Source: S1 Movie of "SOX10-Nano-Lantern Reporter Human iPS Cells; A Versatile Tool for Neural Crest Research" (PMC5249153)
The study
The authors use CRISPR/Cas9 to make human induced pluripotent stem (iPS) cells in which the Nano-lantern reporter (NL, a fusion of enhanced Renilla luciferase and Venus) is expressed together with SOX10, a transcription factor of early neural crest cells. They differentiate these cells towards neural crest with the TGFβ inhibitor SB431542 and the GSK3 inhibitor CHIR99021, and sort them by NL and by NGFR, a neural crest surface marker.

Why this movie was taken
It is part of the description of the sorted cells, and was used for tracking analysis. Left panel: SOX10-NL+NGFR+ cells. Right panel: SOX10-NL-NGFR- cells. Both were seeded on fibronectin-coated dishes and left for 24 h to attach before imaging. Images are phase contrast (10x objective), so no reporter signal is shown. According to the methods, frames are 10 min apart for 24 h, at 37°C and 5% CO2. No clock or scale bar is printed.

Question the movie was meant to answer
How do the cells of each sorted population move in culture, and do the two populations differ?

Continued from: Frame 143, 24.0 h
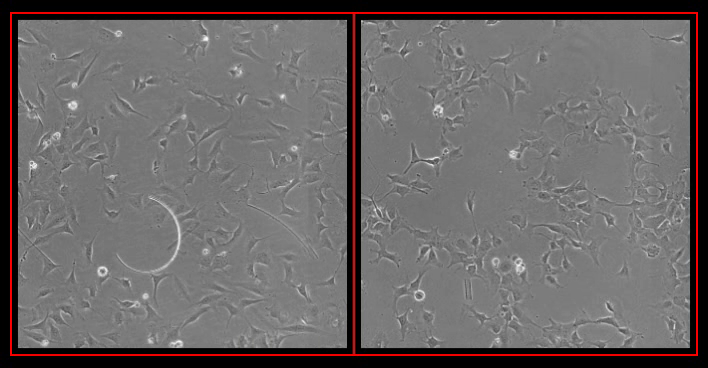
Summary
Both sorted populations crawl on fibronectin, probably by actin-driven protrusion, integrin grip and myosin-driven rear retraction, though none of these molecules is imaged. At 0.0 h the SOX10-NL+NGFR+ cells are mostly single and spindle-shaped or multipolar, while many double-negative cells are compact and linked. By 3.7 h the first population has largely redrawn its layout, and by 6.8 h single cells enter free space. Their tails stretch slowly and can vanish quickly (16.4–16.6 h), and one cell appears to swap front and rear (7.8–9.8 h). Contacts are usually brief but not always repulsive.

Double-negative cells flatten over the first hours and travel too, but more slowly, often within chains and clusters that break (10.3 h), re-form (15.4–16.2 h) and contract or open (21.5–22.1 h). Cells in both populations round up, become two-lobed and respread, often within an hour, especially clearly at 10.6–11.5 h (positive) and 14.7–15.4 h (double-negative). By 24.0 h both fields are more crowded; the double-negative cells form networks around empty fibronectin. Curved fibres and rods drift and turn in both fields and are probably carried by the medium.

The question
The movie answers this for the two fields shown. Both populations are motile, and they differ in speed and in organisation. SOX10-NL+NGFR+ cells shift roughly twice as far as double-negative cells per 10 min, and about twice as far in net displacement over an hour; the step difference holds from the first hours to the last. They move mostly as single cells, without a shared direction (3.7, 6.8, 9.8 and 24.0 h), and become the more evenly spread population in the last third. Double-negative cells move while repeatedly linking, and leave larger empty areas late on (16.9 and 24.0 h). I favour slower crawling with dynamic cohesion over immobility; links may cause the slowness, but weaker intrinsic motility or uneven seeding could contribute. In neural crest studied elsewhere, a switch from E- to N-cadherin is needed for cells to move apart after contact (PMC4552721), so different cadherins could underlie the contrast, but none is imaged here. The difference is not absolute: double-negative cells also cross gaps singly, and positive cells sometimes pair or crowd. Automatic tracking loses the cells that deform most, no scale bar gives true speeds, and one field per population cannot replace independent sorts. Directional persistence remains unsettled.

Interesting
1. Double-negative cells become flatter and more stretched, moving toward the positive cells' shape. This could be slow recovery from sorting or a change of state, including late SOX10 activation. The shape change is fairly certain, its cause is not; their steps stay short all day. Imaging Venus and restaining NGFR at 24 h would test it.

2. Some double-negative cells collapse and respread without dividing (17.4–18.1 h; also about 20 h). This could be transient RhoA/myosin contraction with adhesion loss. I am fairly confident that the first reverses, but not of its mechanism. Actin and myosin reporters, with ROCK inhibition, would test it.

3. Division seems to feed both patterns: positive daughters often separate quickly (8.3–8.5 h, 11.3–11.7 h), whereas double-negative pairs can stay joined, end to end beside a group (13.0–13.5 h) or sending a process to one (22.8–24.0 h). Different adhesion after mitosis could explain this, but examples are few. Measuring daughter separation blind, then perturbing the cadherins these cells express, would test it.

